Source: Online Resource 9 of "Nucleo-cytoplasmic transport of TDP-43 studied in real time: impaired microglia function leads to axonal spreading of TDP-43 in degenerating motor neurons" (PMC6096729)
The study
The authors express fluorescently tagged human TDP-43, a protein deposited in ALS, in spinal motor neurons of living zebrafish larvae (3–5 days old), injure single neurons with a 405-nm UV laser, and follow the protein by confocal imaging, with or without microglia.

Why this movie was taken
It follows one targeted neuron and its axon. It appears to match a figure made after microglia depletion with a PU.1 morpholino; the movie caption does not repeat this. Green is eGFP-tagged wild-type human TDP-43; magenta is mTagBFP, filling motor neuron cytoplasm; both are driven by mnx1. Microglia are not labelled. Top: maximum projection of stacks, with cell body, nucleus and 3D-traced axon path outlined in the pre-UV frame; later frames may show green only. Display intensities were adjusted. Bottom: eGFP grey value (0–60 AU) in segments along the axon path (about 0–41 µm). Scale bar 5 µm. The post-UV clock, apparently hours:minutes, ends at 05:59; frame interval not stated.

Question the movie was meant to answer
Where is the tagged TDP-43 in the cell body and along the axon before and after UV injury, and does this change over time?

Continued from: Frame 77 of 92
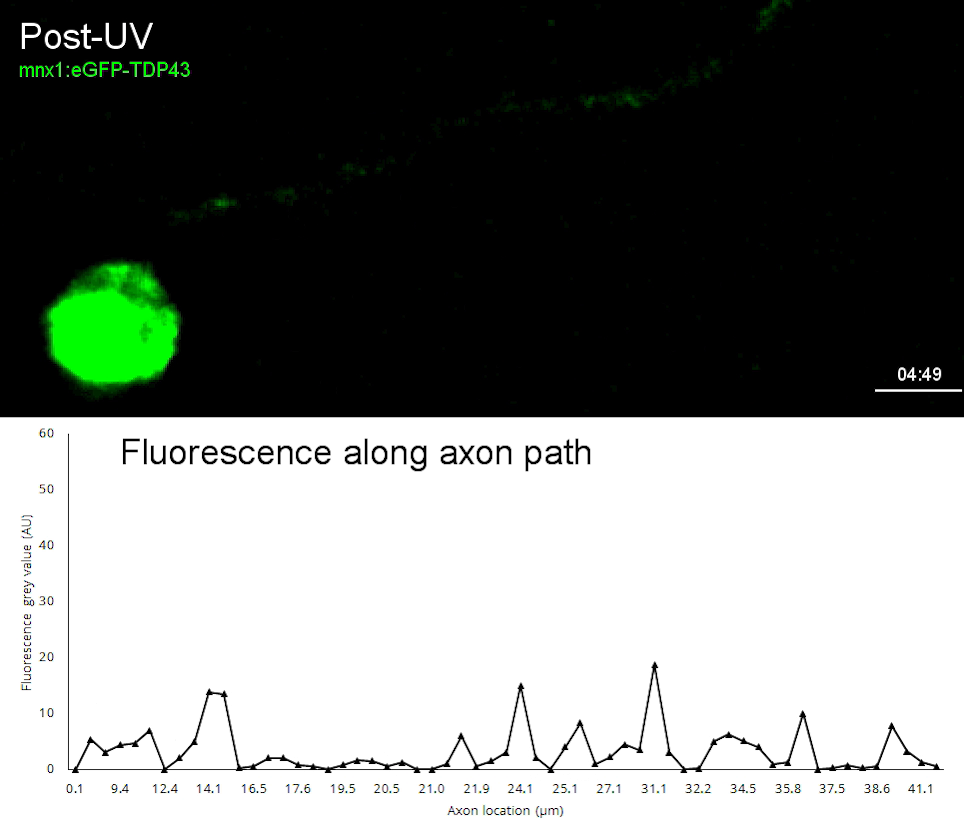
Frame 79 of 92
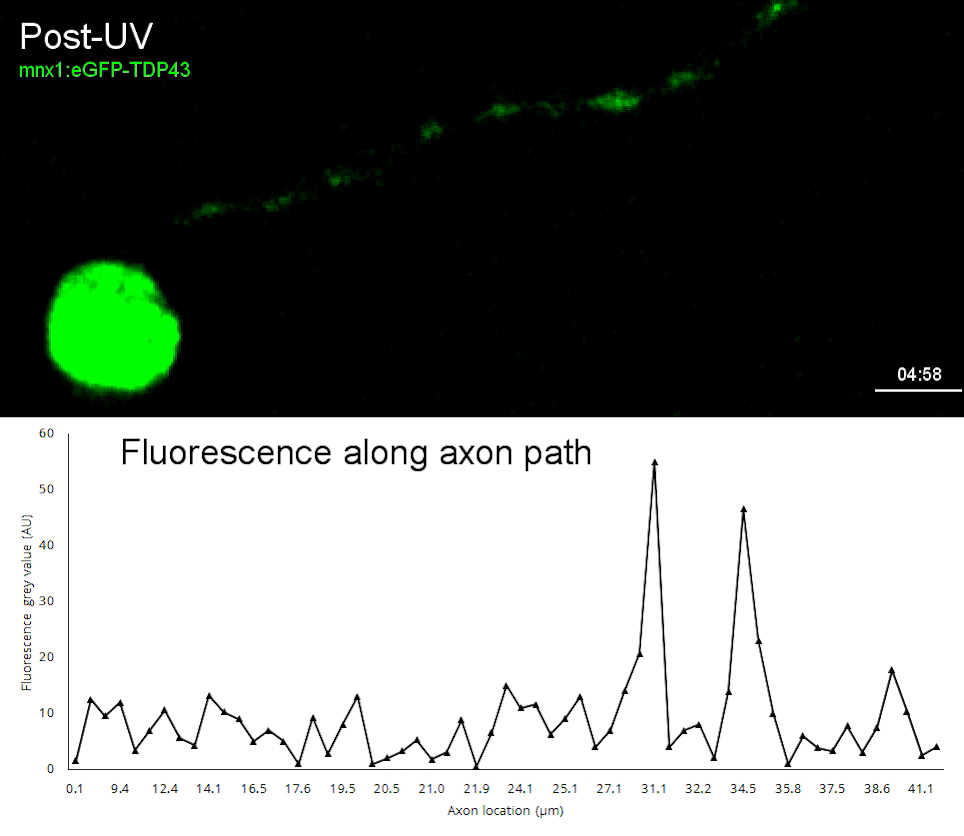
The injured neuron is losing the separation between nucleus and cytoplasm: within nine minutes the TDP-43 haze capping the nucleus climbs steadily almost to display saturation, and the dim notch nearly disappears. The outline hardly grows, so protein is filling existing cytoplasm, which fits a leaky nuclear envelope or failed import. Saturation still hides how much the nucleus loses.

The axon keeps gaining TDP-43. A fairly continuous line at 04:54 resolves by 04:58 into separate beads, and many segments now read 5–15 AU. The gain is strongest distally: about 19 to 55 AU near 31 µm and 6 to 46 near 34.5, while the peaks near 14 and 24 µm barely change. Simple diffusion from the cell body would not favour distal sites, so TDP-43 is probably pooling in axonal swellings, as in degenerating axons, or collecting in granules; without the mTagBFP channel these look alike. The site near 31 µm is close to the earlier intermittent peak, making noise a less likely explanation for that.

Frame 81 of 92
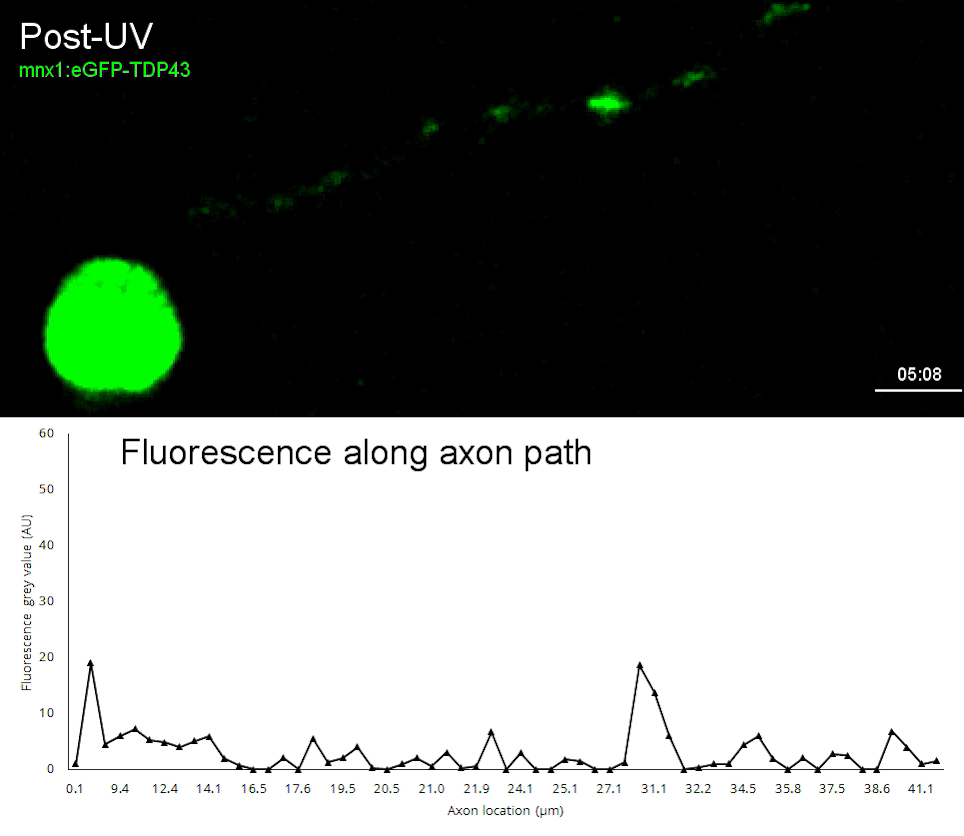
The injured neuron's TDP-43 is gathering into fewer axonal sites, while its cell body becomes almost uniformly filled. The cap over the nucleus is now saturated except for a few small dark pits, and the side notch is gone, leaving a smooth, rounded soma. This supports continued mixing of nuclear and cytoplasmic protein, with at most slight swelling, a few tenths of a micrometre at the edge.

In the axon, the bead near 31 µm becomes brighter and more compact through 05:03 and 05:08 and ends about 0.5 µm nearer the soma, while the segments nearest the soma and between beads fade. The next bead outward brightens until 05:03 and then dims. TDP-43 is probably pooling in a focal swelling as the axon beads, although granule clustering or a local focus shift could look alike.

The profile seems to contradict this, repeating at 05:03 and then falling from about 55 to 19 AU, with its peak one segment nearer the soma. The bead has not dimmed, and it lies nearly 1 µm to one side of the traced path both before and after the drop, so a sideways shift of the axon does not explain it. A change in depth, or uneven sampling at the edge of a fixed path, could. The drop is therefore poor evidence of clearance, and peak heights need caution.

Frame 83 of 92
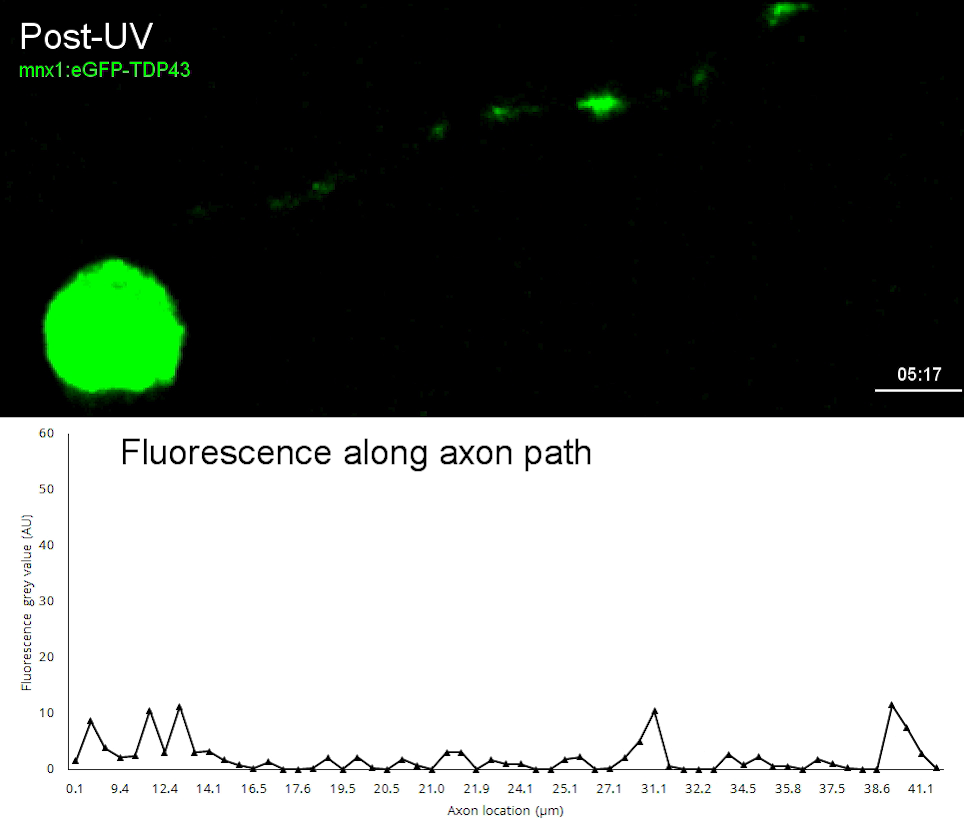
The injured neuron's TDP-43 is settling into separate axonal beads, while its soma stops looking smoothly round. The pits in the saturated cap shrink to one faint trace, consistent with protein filling the remaining cytoplasm. By 05:17 the cell edge has a small peak on top, a bump toward the axon side and a shallow indentation below, without obvious growth. That may be early membrane blebbing in a dying cell, but a single time point is thin evidence.

Along the axon, the weak signal between beads thins, especially near the soma, and the bead just beyond the brightest one drops to less than half. The brightest bead persists. Distally, the bead at the field's edge becomes more compact and brighter, and the profile near 39 µm rises from about 7 to 12 AU. Progressive beading of a degenerating axon fits, but the gaps need not be breaks, since mTagBFP is not shown.

The 31 µm peak halves to about 10 AU although its bead stays bright and keeps its distance from the traced path, so the fixed trace again under-reads that bead rather than showing loss.

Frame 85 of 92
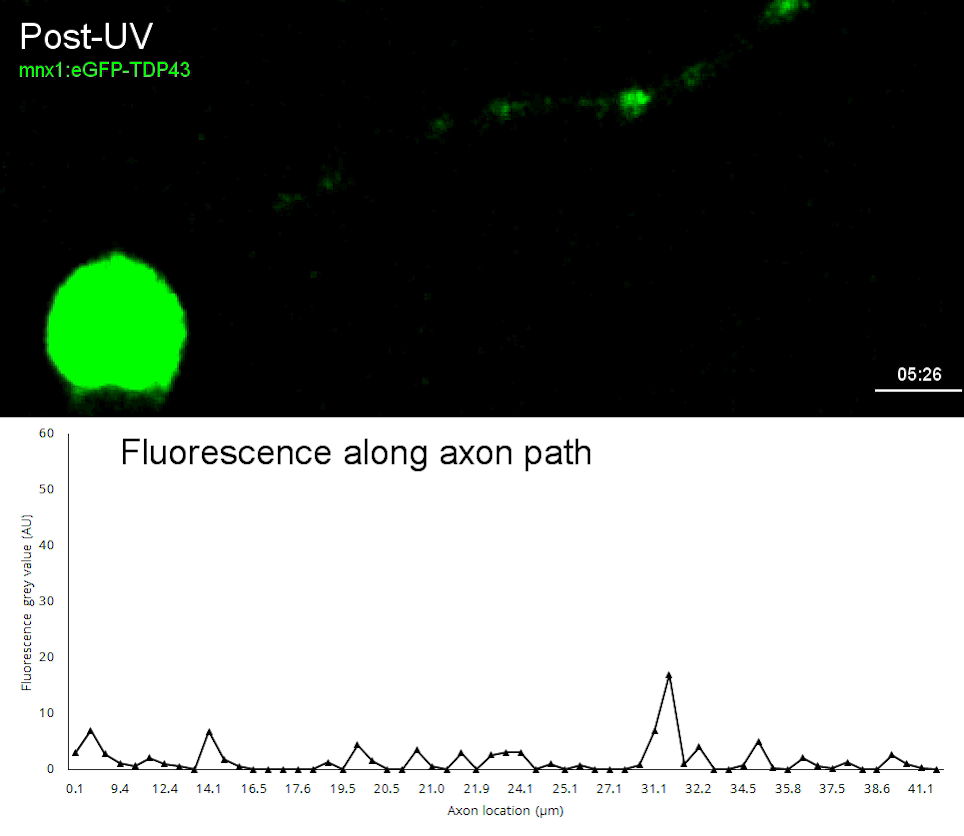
The injured neuron's soma is now uniformly saturated with TDP-43: the last pits in the cap disappear by 05:26, as expected if protein has filled the remaining cytoplasm. A dimmer eGFP skirt widens beneath the indented lower edge over these nine minutes. It may be a bleb, a basal process or thin cytoplasm coming into view. The bump toward the axon smooths away while the top peak stays, so my earlier suggestion of blebbing is only weakly supported.

In the axon, the brightest bead changes little by 05:22, then appears rounder and about 1.3 µm farther from the soma by 05:26. Neighbouring beads shift less, by roughly 0.3–0.7 µm, so movement of the whole axon can explain only part of this. The bead may have slid, or TDP-43 may have passed into an adjacent swelling. The profile agrees, its peak advancing one segment and rising from about 10 to 17 AU.

Signal nearest the soma thins, with peaks near 12–13 µm falling from about 11 to 2 AU or less, so the full soma is not steadily filling the proximal axon.

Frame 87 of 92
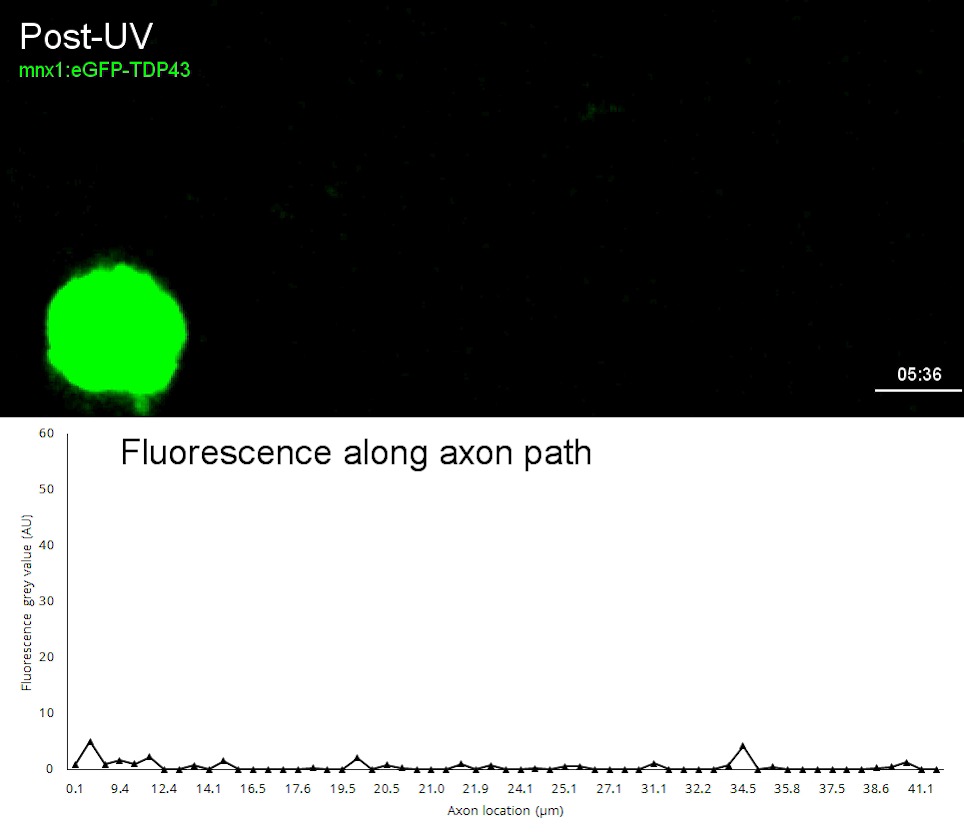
The injured neuron abruptly loses nearly all detectable TDP-43 from its axon, while its soma stays saturated. At 05:31 the beads are still present and the brightest has stretched along the axon. By 05:36 that bead and the one at the field's edge are gone, leaving faint specks and about a twentieth of the displayed axonal signal. The profile agrees: the roughly 17 AU peak near 31 µm drops to about 1, with only 4–5 AU left near 8 and 34.5 µm.

Such simultaneous loss does not resemble beads moving away one by one. The axon may have ruptured and released soluble TDP-43, which would argue against solid aggregates in the beads; in injured mouse axons, swellings do rupture and release their contents before the axon breaks up [PMC7508847]. In another UV-injured neuron of this study, membrane-labelled axon fragments stayed visible for about 20 minutes, so losing the contents fits better here than losing whole fragments. Microglial removal seems less likely, but cannot be excluded. The specks that remain lie where the proximal and brightest beads were, so a large sideways shift is unlikely; a focus change could still hide the axon.

The soma's saturated upper edge recedes, leaving a dim fringe, and a small protrusion appears below. Early blebbing is possible, but the skirt I described earlier has not kept widening.

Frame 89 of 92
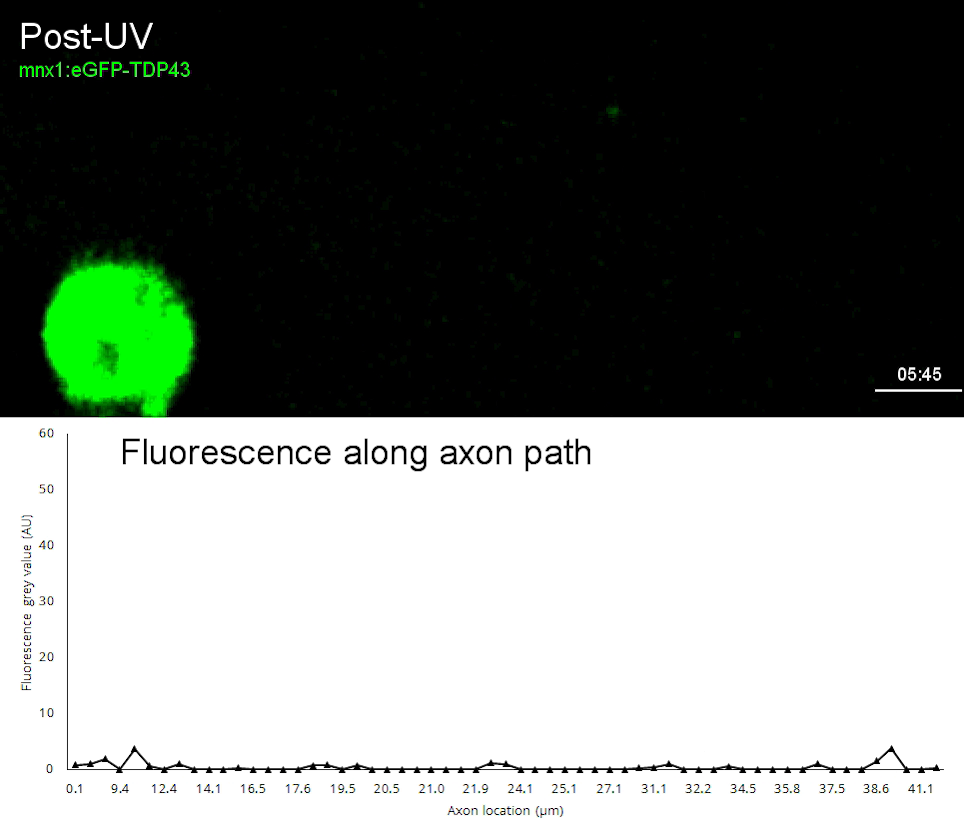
The injured neuron's soma is probably starting to fail as a container: it spreads slightly while its TDP-43 stops looking uniformly dense. A tiny dim pit at 05:40 enlarges by 05:45, patches open on the upper, axon-facing side, and the fringe becomes ragged as the cell widens by less than a tenth. Swelling could dilute the protein and vacuoles could exclude it, but leakage through a permeable membrane is the better reading: faint eGFP appears around the cell at 05:45 and falls off with distance, about sixfold over 35 µm. Higher gain would raise the field evenly and should not darken the soma, and focus blur would not be expected to reach so far.

The protrusion below brightens to saturation over both steps, which strengthens the case for a bleb, although a process filling with TDP-43 would look similar.

The axon stays empty, making a momentary focus slip less likely. One faint spot keeps its place at the former brightest bead in both images, probably a remnant. The profile's 4 AU peaks have moved to about 10 and 39 µm, so they may be noise.

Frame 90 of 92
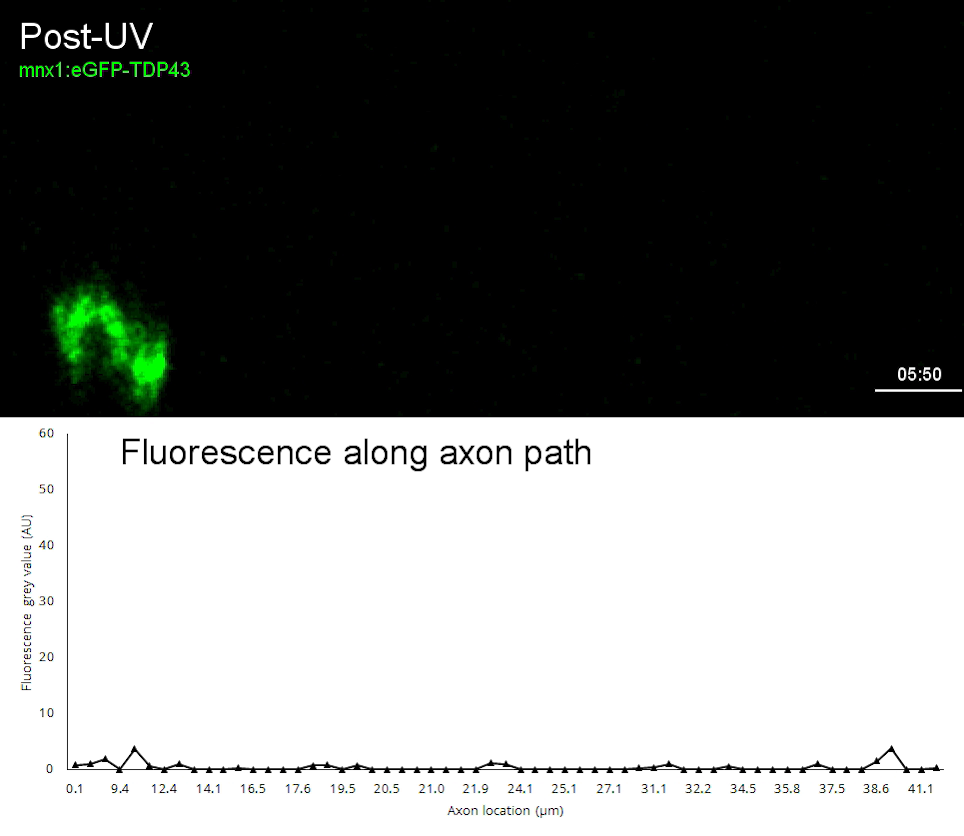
The injured neuron's soma collapses as a container: within five minutes it loses most of its detectable TDP-43, at least about 70% of the displayed signal, some 14 minutes after the axon emptied. Plasma membrane rupture fits best, with soluble protein escaping and diluting into the surrounding tissue, where the haze seen at 05:45 has thinned to a weak halo. Swelling alone could not cause so large a loss, so leakage is now the better reading of the pits at 05:45. Saturation may have hidden an earlier decline, making the loss look more sudden than it was.

What stays is an arch of TDP-43 around a dark zone, near where the central pit was, plus a brighter clump just above the base of the former protrusion. This remnant is probably protein bound to nuclear material, membranes or aggregates, or caught in shrunken debris. The protrusion below has lost its saturated signal too, so it was probably continuous with the soma.

Engulfment by an unlabelled phagocyte or a focus shift cannot be excluded. The axon profile repeats 05:45 exactly, so it adds no new evidence.

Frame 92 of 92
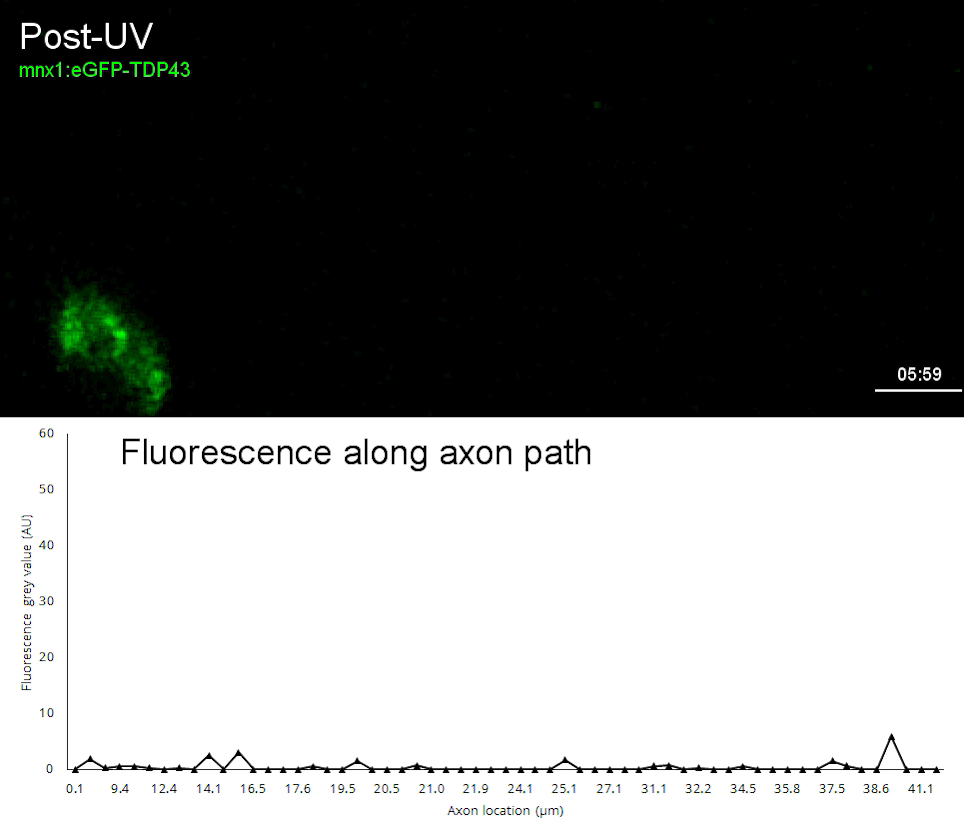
The injured neuron's remnant keeps giving up TDP-43, now as a slower fade after the abrupt collapse, with nearly half its signal lost in nine minutes. At 05:54 the arch closes into a ring roughly 4 µm across around the dark zone, perhaps the shell of a dead nucleus or a large vacuole. By 05:59 the ring is patchy and much dimmer, and the clump near the former protrusion has faded to a loose streak. My suggestion that this remnant is tightly bound protein is therefore weakened: much of it may be slowly dissolving or being degraded, although focus drift could add to the fade. The remnant stays in place without breaking up or being carried off, so nothing here points to engulfment, but phagocytes are unlabelled.

The axon remains essentially empty; a weak peak near 39 µm persists at about 6 AU, possibly residue. Overall, TDP-43 entered the axon in quantity only late, shortly before the neuron apparently ruptured, and no lasting axonal accumulation is seen.

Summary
A motor neuron normally holds TDP-43, an RNA-binding protein, mostly in its nucleus through nuclear import. Before UV, this cell's eGFP-TDP-43 lay in nuclear patches, with three weak cytoplasmic spots and an essentially empty axon. For over four and a half hours after injury the nucleus stayed filled, while a neighbouring, probably cytoplasmic pool, sited where two of those spots had been, faded, reappeared abruptly at 02:20 and faded again. Background speckle rose at 02:20 and stayed up, so a lasting detection change explains much of that return; it also revealed sparse TDP-43 in the axon. From 04:44 the cytoplasmic cap brightened, and by 04:49 TDP-43 lined most of the traced axon. By 05:26 the soma was uniformly saturated and the axonal protein lay in separate beads. Probably the nuclear barrier or import failed, letting protein spread. The axon lost nearly all signal between 05:31 and 05:36. By 05:45 the soma was patchy and surrounded by a haze that thinned with distance; it lost most of its TDP-43 within the next five minutes, most likely by membrane rupture. A ring-like remnant was fading at 05:59.

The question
Partly answered. TDP-43 was mainly nuclear before UV, with no detectable axonal protein (frame 1), and apparently remained so for hours (frame 35). A little was detectable in the axon from 02:20 (frame 45), when detection improved, so its arrival cannot be dated. It then filled the cytoplasm and entered the axon in quantity late (frames 77–85), peaking near 55 AU around 31 µm at about 04:58–05:03 (frames 79–80). It vanished from the axon by 05:36 (frame 87), leaving no lasting accumulation. Saturation hides nuclear loss, mTagBFP is not shown after UV, and the brightest bead lies nearly 1 µm beside the drawn trace, so exact compartments and amounts are uncertain. One cell without a comparison cannot show the effect of microglia, whose depletion is unconfirmed here.

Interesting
The axon received most of its TDP-43 as the cytoplasm filled, hours after injury. Delayed failure of the nuclear barrier could release both together. The coincidence is fairly clear, the mechanism a guess. Unsaturated imaging with a nuclear-envelope marker and an NLS-tagged reporter would separate rupture from failed import.

TDP-43 built up most in the distal axon and gathered in beads: the displayed distal signal rose about fivefold from 04:49 to 05:31, while signal near the soma fell by about four fifths after 04:58. Axonal swellings could pool soluble protein, or granules could cluster. I am confident of the beading and the distal bias, which the images show without relying on the trace, but not of the cause. Simultaneous mTagBFP imaging would reveal swellings; photobleaching would test whether the protein is mobile.

The axon emptied about 14 minutes before the soma collapsed. Axonal membranes may fail first, releasing mostly soluble protein; the haze centred on the soma at 05:45 supports leakage there. The order is fairly secure, axonal rupture only probable, since focus or unlabelled phagocytes could contribute. A membrane marker, an impermeant dye and labelled phagocytes, imaged every few seconds, would test it.

